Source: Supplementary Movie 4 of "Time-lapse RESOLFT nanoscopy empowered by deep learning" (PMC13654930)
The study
The authors combine RESOLFT super-resolution microscopy (parallelized version, MoNaLISA) with neural networks that denoise dim images or fill in images recorded with fewer scan positions, to film living cells for longer or faster.

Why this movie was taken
It applies the fast version, Fast-MoNaLISA, to mitochondria in a living human U2OS cell (printed "U20S") expressing OMP-rsEGFP2, a switchable fluorescent protein targeted to the mitochondrial outer membrane. Blue to white shows the intensity of this single label. It is a single 2D plane, about 35 x 35 µm, at 2 Hz (0.5 s per frame). According to the paper, 25% of scan positions are recorded and each image is restored by a network using five consecutive frames, so these are predictions, not raw images. The full field is shown first, scale bar 5 µm; later, boxed regions are enlarged in insets (1 µm bar in the last frame). There are two zoomed regions; the clock reads 0.0 to 37.5 s, and the sequence may be replayed or paused between them (unsure). No treatment is stated.

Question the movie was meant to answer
How do mitochondria move and change shape over seconds at this frame rate?

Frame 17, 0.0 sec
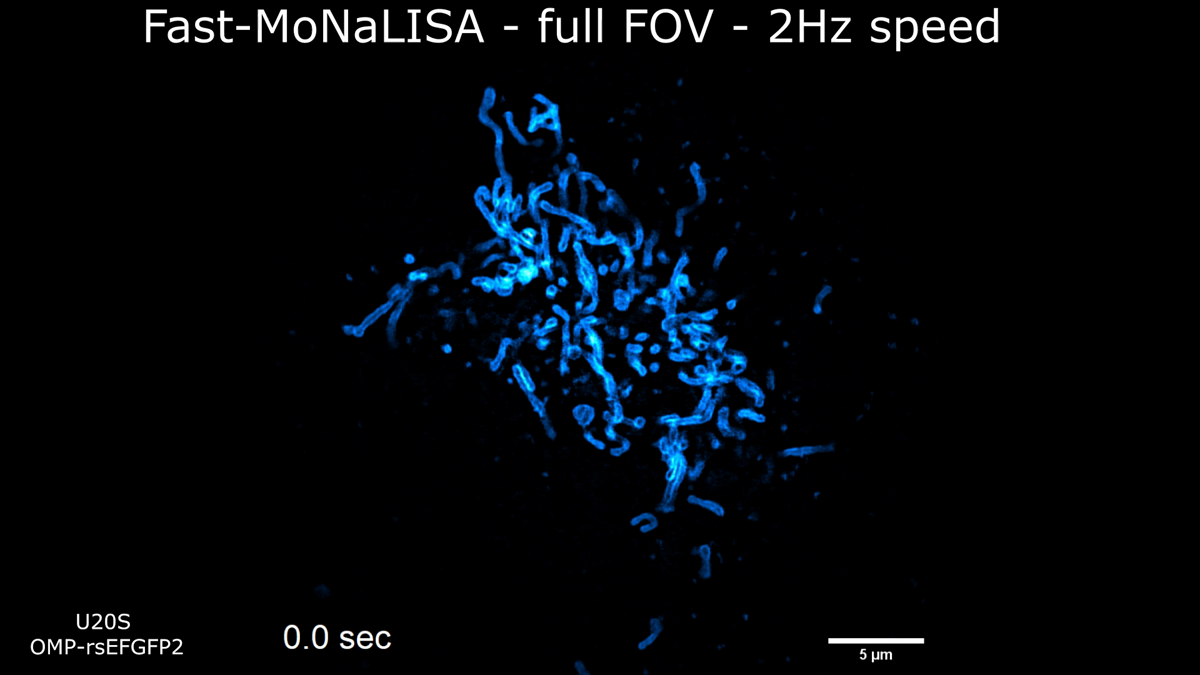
Mitochondria in this human osteosarcoma cell are respiring organelles bounded by two membranes, and OMP-rsEGFP2 marks only the outer one. The inner membrane, cristae and matrix are unlabelled, so many tubules appear as paired edges around a dim interior, and several small mitochondria appear as rings. In mammalian cells generally, kinesin and dynein pull mitochondria along microtubules through Miro–TRAK adaptors. Drp1 constricts and divides them, often at ER contacts, while mitofusins fuse outer membranes and OPA1 fuses inner ones. Together these processes distribute mitochondria and let them share or segregate their contents. The movie asks how their position and shape change over seconds, when sliding, bending and the quick final steps of division could be caught.

At the start, the population is mixed. Long, curved tubules crowd and overlap in the central mass, alongside short rods and round profiles, while isolated tubules extend into the thinner periphery, including a short, bent one with a brighter, rounded end. The round forms could be fragments, swollen mitochondria or tubules cut across by the single plane, so they do not by themselves show fragmentation or stress. The faint peripheral puncta may be small mitochondria, vesicles or out-of-plane pieces. One frame cannot yet reveal movement, fission or fusion.

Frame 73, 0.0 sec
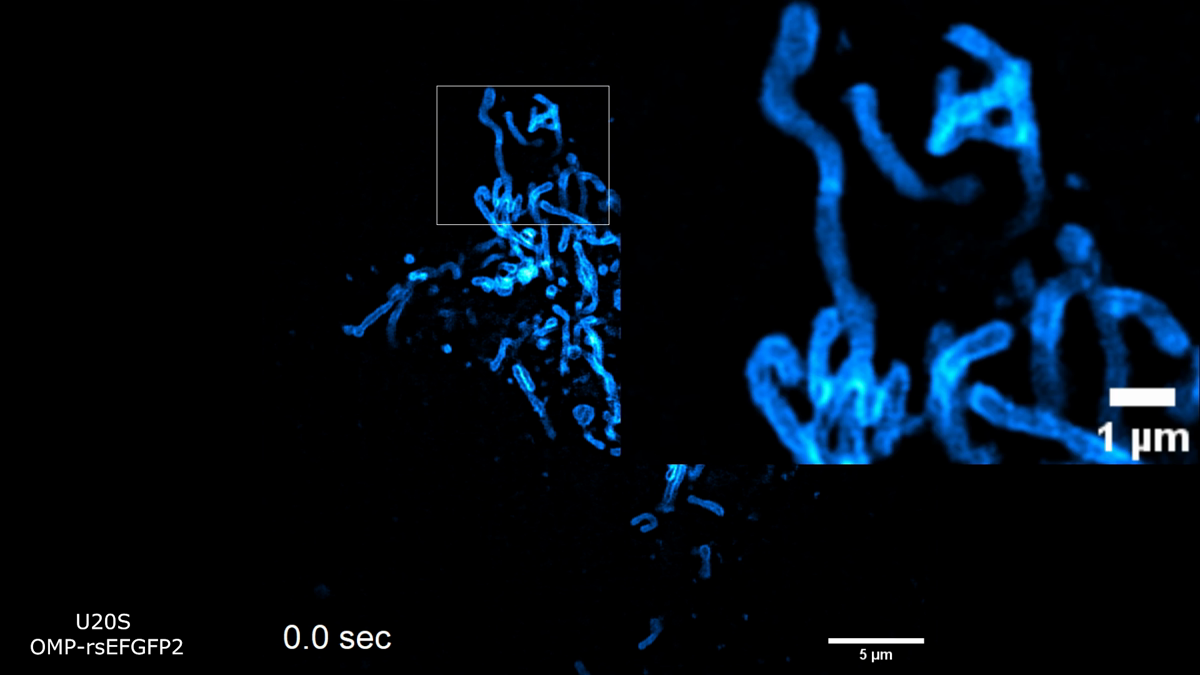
No biological time has passed: the clock still reads 0.0 s, so the mitochondria have not changed, and the enlarged upper margin of the network simply gives a starting point for what follows. Here one long tubule reaches outward from a crowded cluster, probably along microtubules, which are not labelled. Several tubules in the cluster end in rounded caps where the paired edges join, as expected for a closed outer membrane.

Two places are worth following. A short, curved tubule narrows to a faint neck before a dim bulb, which could be a constriction before fission, a thin bridge or a tubule tilting out of the plane. Nearby, a compact mitochondrion encloses a small gap and trails a fading tail. It may be a truly branched, looped organelle made by fusion, or tubules folded and crossing. Only movement can separate these: connected parts should be pulled together, whereas overlapping ones can slide apart.

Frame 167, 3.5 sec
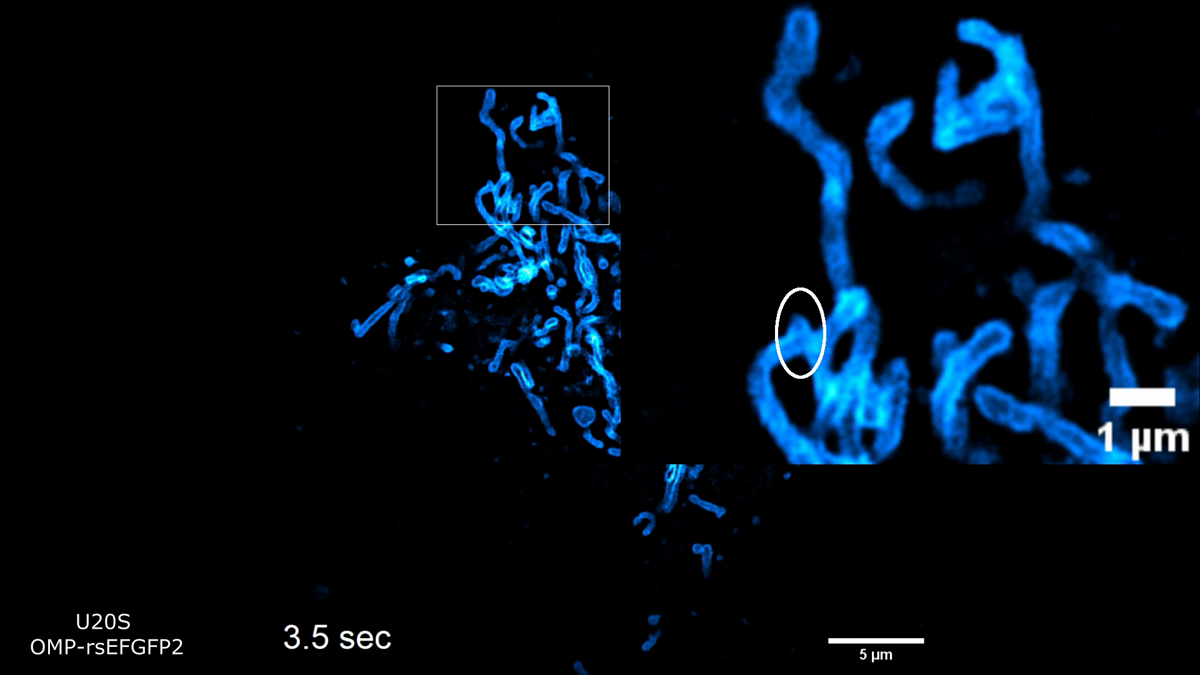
Mitochondria here are bending and changing contacts within seconds, probably through motor pulling and microtubule or actin movement on flexible tubules. In the cluster, the curled, capped tubule swings its end against a neighbour by 1.0 s, closing a loop, and at 3.5 s a pointed protrusion stands on its upper edge beside that contact (circled). The protrusion was absent at 3.0 s, so it formed within about half a second. A motor may be drawing out the outer membrane there, or the two mitochondria may be tethering before fusion. Overlapping edges cannot show whether the membranes have merged, and inner-membrane fusion is invisible with this marker.

The short, curved tubule bends into a hook mainly after 2.0 s, yet its dim end neither separates nor moves far, so fission has not occurred. The looped mitochondrion's gap narrows, which folding could cause without fusion. From 3.0 s its tail faintly touches a neighbour whose round end has become a rod reaching toward it, a possible new contact. The small side bulge circled at 1.5 s is absent at 1.0 s and gone by 2.0 s: either a brief membrane protrusion or a restoration error.

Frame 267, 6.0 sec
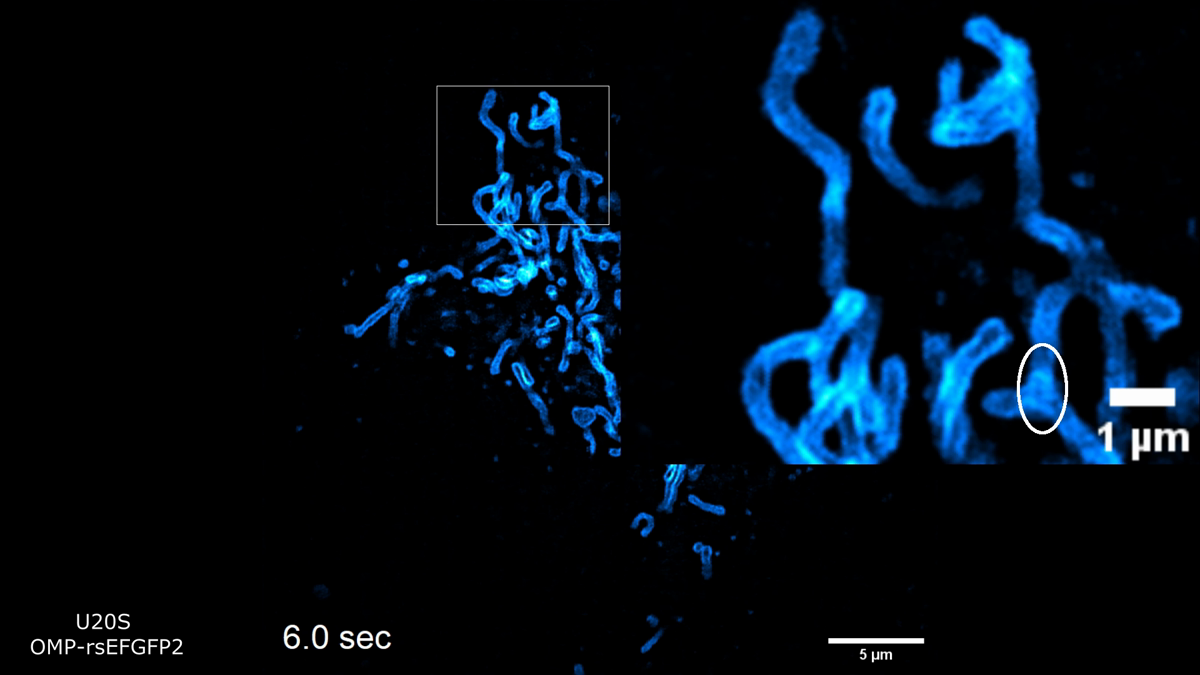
Several mitochondria now gain end-to-side or end-to-end contacts, as expected if fusion is beginning, though close docking or overlap could look the same. In the cluster, the pointed protrusion is gone by 4.0 s, having lasted no more than about a second, and the tubule runs smoothly into its neighbour just below the bright cap. That junction persists at 6.0 s while the loop beneath it opens, so the tubules are probably tethered or joined.

A second tubule, whose lower end faded out beside a diagonal one until 4.5 s, joins it from about 5.0 s and most strongly at 6.0 s (circled). The diagonal tubule now bends toward the contact and rises into a broad, triangular peak, suggesting a mechanical link or a short protrusion drawn up from its side. Mitofusins could tether and merge such outer membranes; five-frame restoration blurs the exact moment.

The looped mitochondrion's tail lets go of the rod at 4.5 s and is joined to it again from 5.0 s, so this contact is intermittent. The hooked tubule straightens, and its dim end stays attached by a more continuous link, weakening the case for imminent fission there.

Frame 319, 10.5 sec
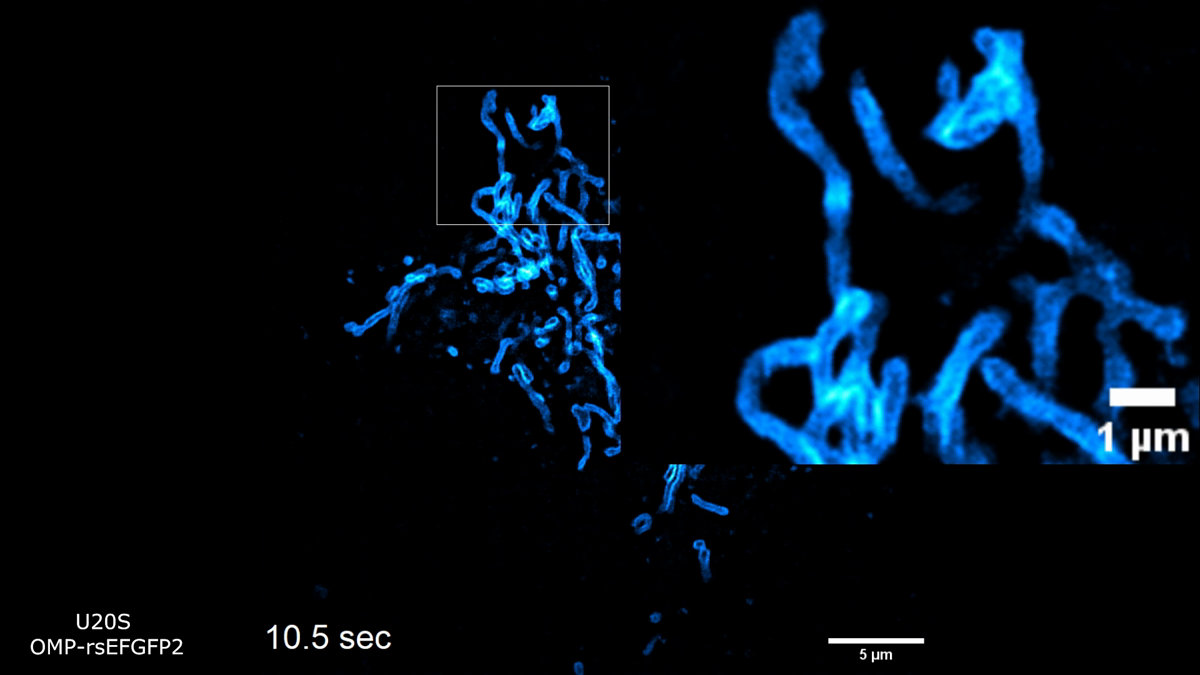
The mitochondria are making brief, reversible contacts, so the junction circled at 6.0 s, which I read as possibly the start of fusion, did not become a lasting one. The diagonal tubule stays joined to the tubule above it until 8.0 s, the link dwindles at 8.5 s, and by 9.0 s it is free and straighter, so the junction lasted roughly 4 s. The straightening fits a mechanical link that had been holding it bent. By 9.5 s its end has swung against the neighbouring capped rod, making a sharp inverted V (arrow); they still touch at 10.0 s, and by 10.5 s a narrow gap separates them again.

Reversible mitofusin tethering or chance docking could explain this. Kiss-and-run fusion, known from other mammalian cells, is also possible, but needs a matrix marker to show content exchange. Five-frame restoration makes such short contact times approximate.

The looped mitochondrion's tail also thins to a faint link with its rod, so that apparent connection is weakening too. The hooked tubule keeps its dim end, still without fission.

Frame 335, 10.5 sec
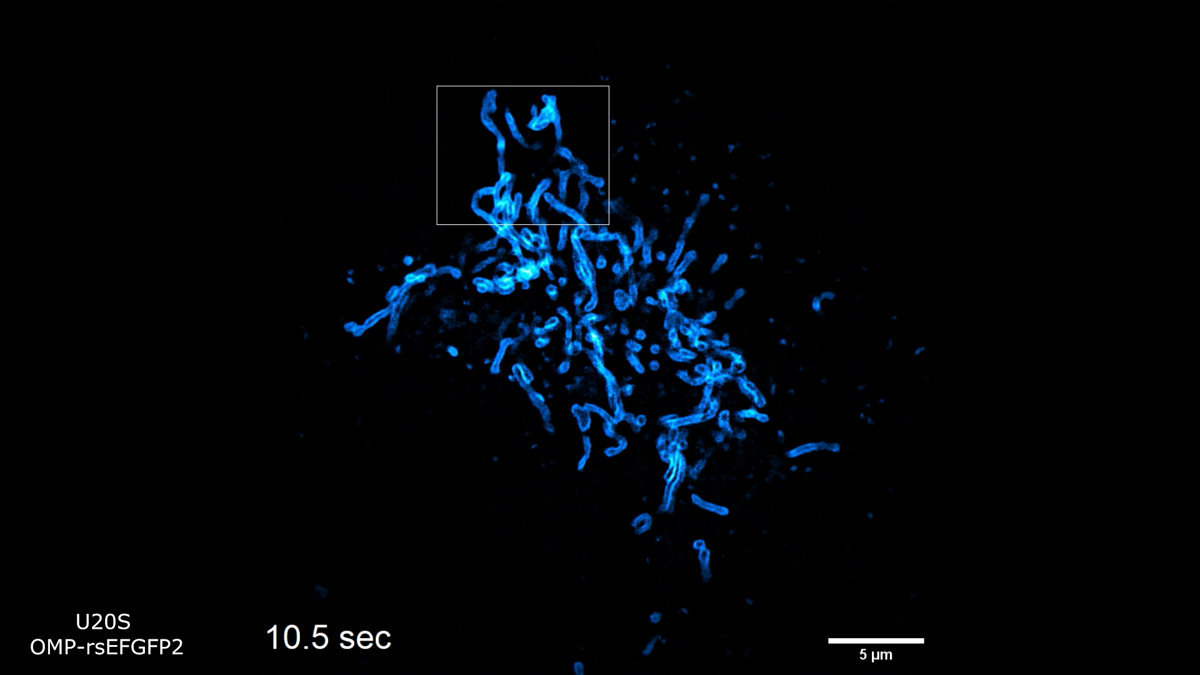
No biological time has passed: the clock still reads 10.5 s, so the mitochondria are the same ones at the same moment, now seen across the whole cell again. The cell still holds the mixed population described at the start, with a crowded central mass of long tubules, short rods and ring-like profiles, and isolated mitochondria in the thinner periphery. The bending, docking and release followed so far therefore look like local rearrangements, with no obvious collapse or wholesale fragmentation of the network over these 10 s.

That fits what is known from other mammalian cells, where individual contacts can form and break in seconds while overall network shape, set by the balance of fusion, fission and transport, usually shifts over minutes or longer. The many separate rods and rings would give tubules frequent chances for contact, although a single plane cannot show which of them connect above or below it.

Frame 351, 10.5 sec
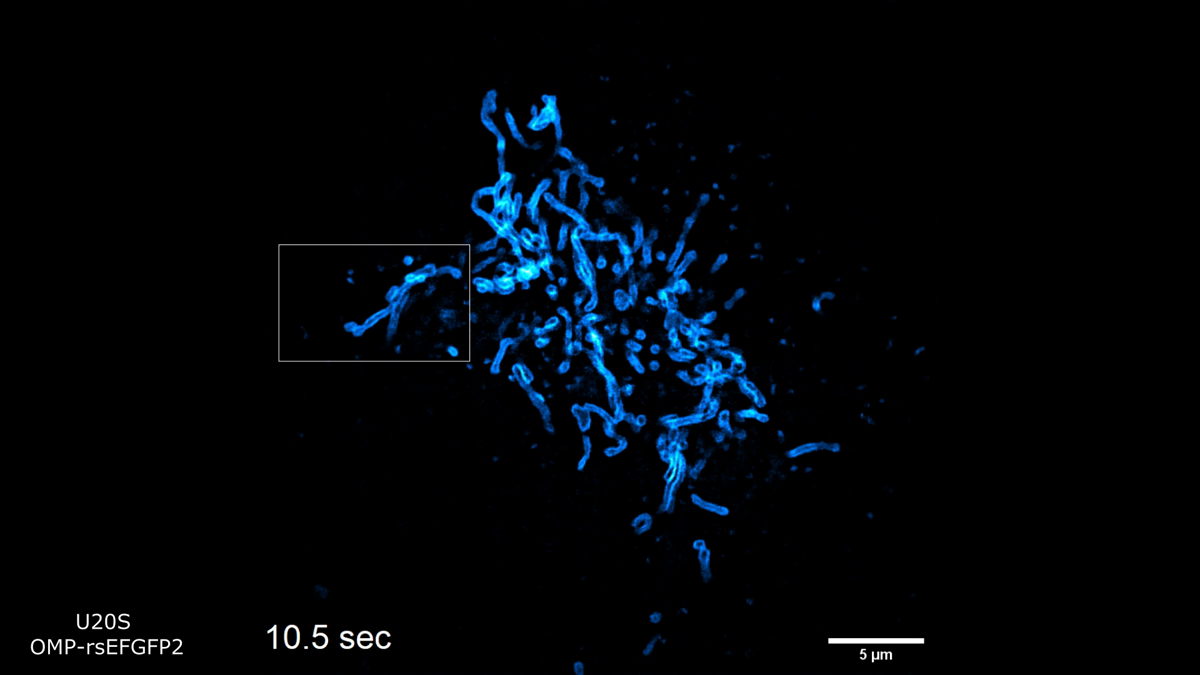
No biological time has passed: the clock still reads 10.5 s and the mitochondria are unchanged, but attention now moves to a more isolated group at the cell's periphery. Here several tubules lie along one curved path, probably a shared microtubule bundle, although no cytoskeleton is labelled. The outer membranes look brightest where profiles lie side by side or overlap, so this need not mean more OMP-rsEGFP2 per membrane.

One tubule ends outward in a small bulb, a fainter one splays away from the bundle and fades, perhaps by leaving the plane, and small round profiles sit along the middle. These could be beads on one continuous mitochondrion, separate small mitochondria docked alongside it, or crossings. Sliding past one another would indicate separate organelles, while moving or bending together would suggest tethering or continuity. With fewer neighbours than in the crowded cluster, contacts and any division should be easier to follow.

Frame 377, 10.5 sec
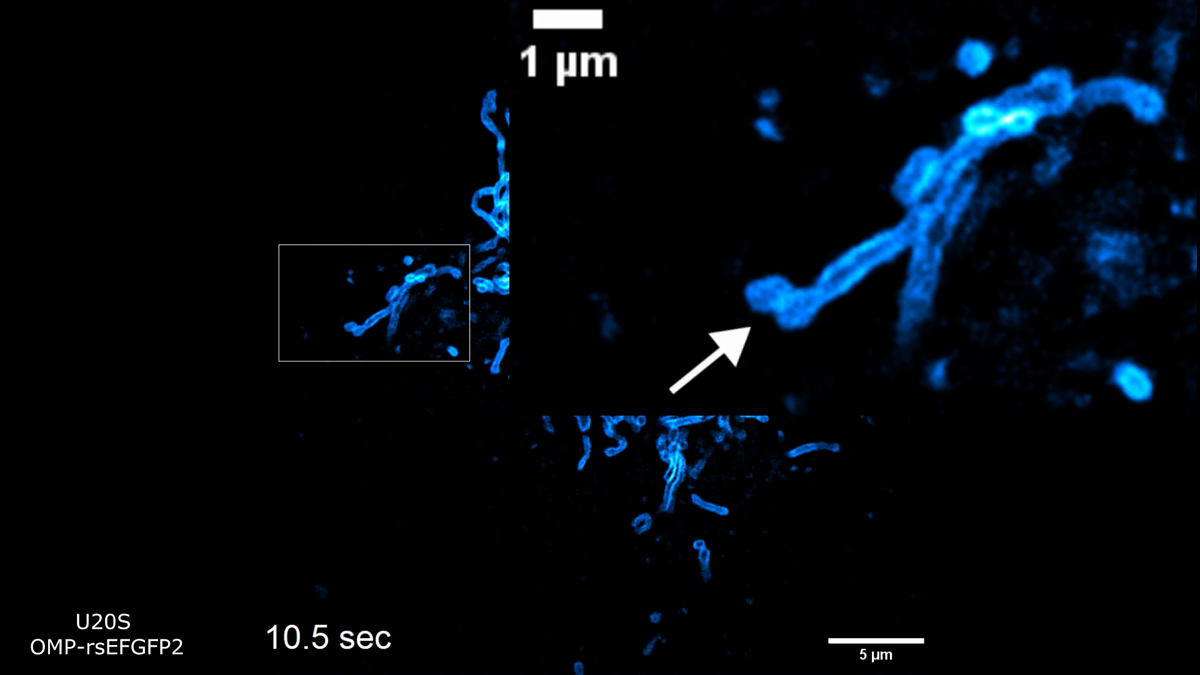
No biological time has passed, so these peripheral mitochondria are unchanged, but the enlargement resolves their outer membranes well enough to refine the choices I listed. The outward tubule ends in a small lobe set off by a shallow notch (arrow). That could be an early constriction before a small piece divides off, a separate small mitochondrion docked at the tip, or simply a bent end; a deepening notch followed by separation would favour fission, in which Drp1 usually makes the final constriction.

Of the round profiles along the bundle, the oval one beside the fork has largely its own outline, so it is probably a separate mitochondrion lying against the tubule. The brightest forms a figure-eight: either one short mitochondrion with a waist or two touching. Its bright middle probably reflects closely spaced membranes. The splayed tubule fades gradually rather than ending in a cap, supporting the idea that it leaves the plane.

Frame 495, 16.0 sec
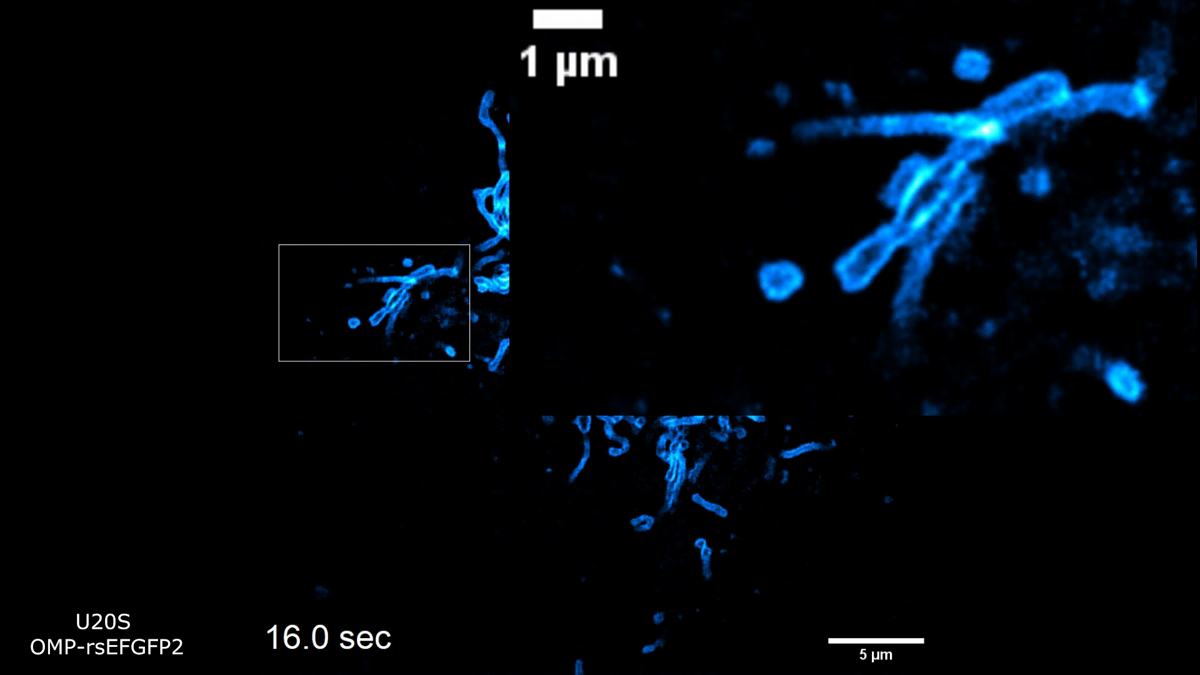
The outermost mitochondrion has probably just divided at the notch I flagged. The lobe stays firmly joined until 14.0 s, while the bend at the notch straightens; at 14.5 s only a faint bridge remains, and by 15.0 s the lobe is a separate ring. The parent tubule has drawn back nearly 1 µm by 16.0 s into a blunt, closed end while the ring barely moves, so the parent recoils, as if tension were released when the neck gave way. Drp1 probably made the cut, though it is unlabelled. A docked small mitochondrion letting go remains possible, but the continuous bend joining the two until 14.0 s makes that less likely.

Meanwhile, from just after 13.0 s and so before the break, the bright figure-eight mitochondrion sends out a thin tubule, and by 15.0 s an organelle nearly 3 µm long stands in its place, its tip having advanced at about 1 µm/s. Its inner end shifts only slightly, so it is stretched or unfolded rather than carried along. That speed suits a kinesin on a microtubule. The tip then advances more slowly toward a faint punctum (arrows), still separated by a gap.

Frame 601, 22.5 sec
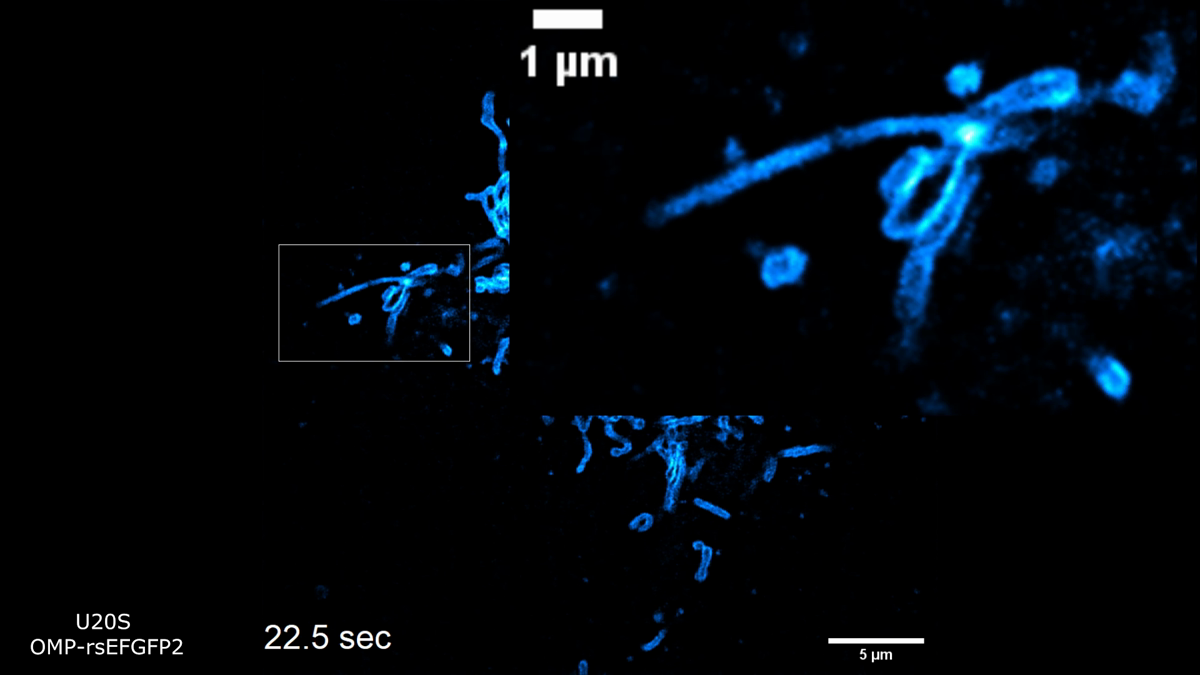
The peripheral mitochondrion keeps being drawn out into a long, thin tubule, probably by kinesin at its tip. From the bright crossing to the tip it grows from about 3 to 5 µm in 6.5 s, advancing fastest before 18.0 s (about 0.5 µm/s), then at about 0.3 µm/s. Its base stays near the crossing, so this is extension or sliding out of membrane hidden there, rather than transport of a whole short organelle. The punctum it approached did not stop it: the tip meets it at 16.5–17.0 s and is past it by 18.0 s, and a small bump remains on the tubule's side, probably docked. By 22.5 s the tip is nearing a second faint punctum, still about 1.2 µm away (arrows).

The parent from the likely fission keeps shortening, by roughly 1 µm, and folds against the oval neighbour, closing a loop. The ring it left stays separate and nearly still, strengthening the fission reading, though such slow shortening suggests more than elastic recoil. By 22.5 s the link on the crossing's other side has faded to a faint neck, perhaps another constriction or a shift out of the plane.

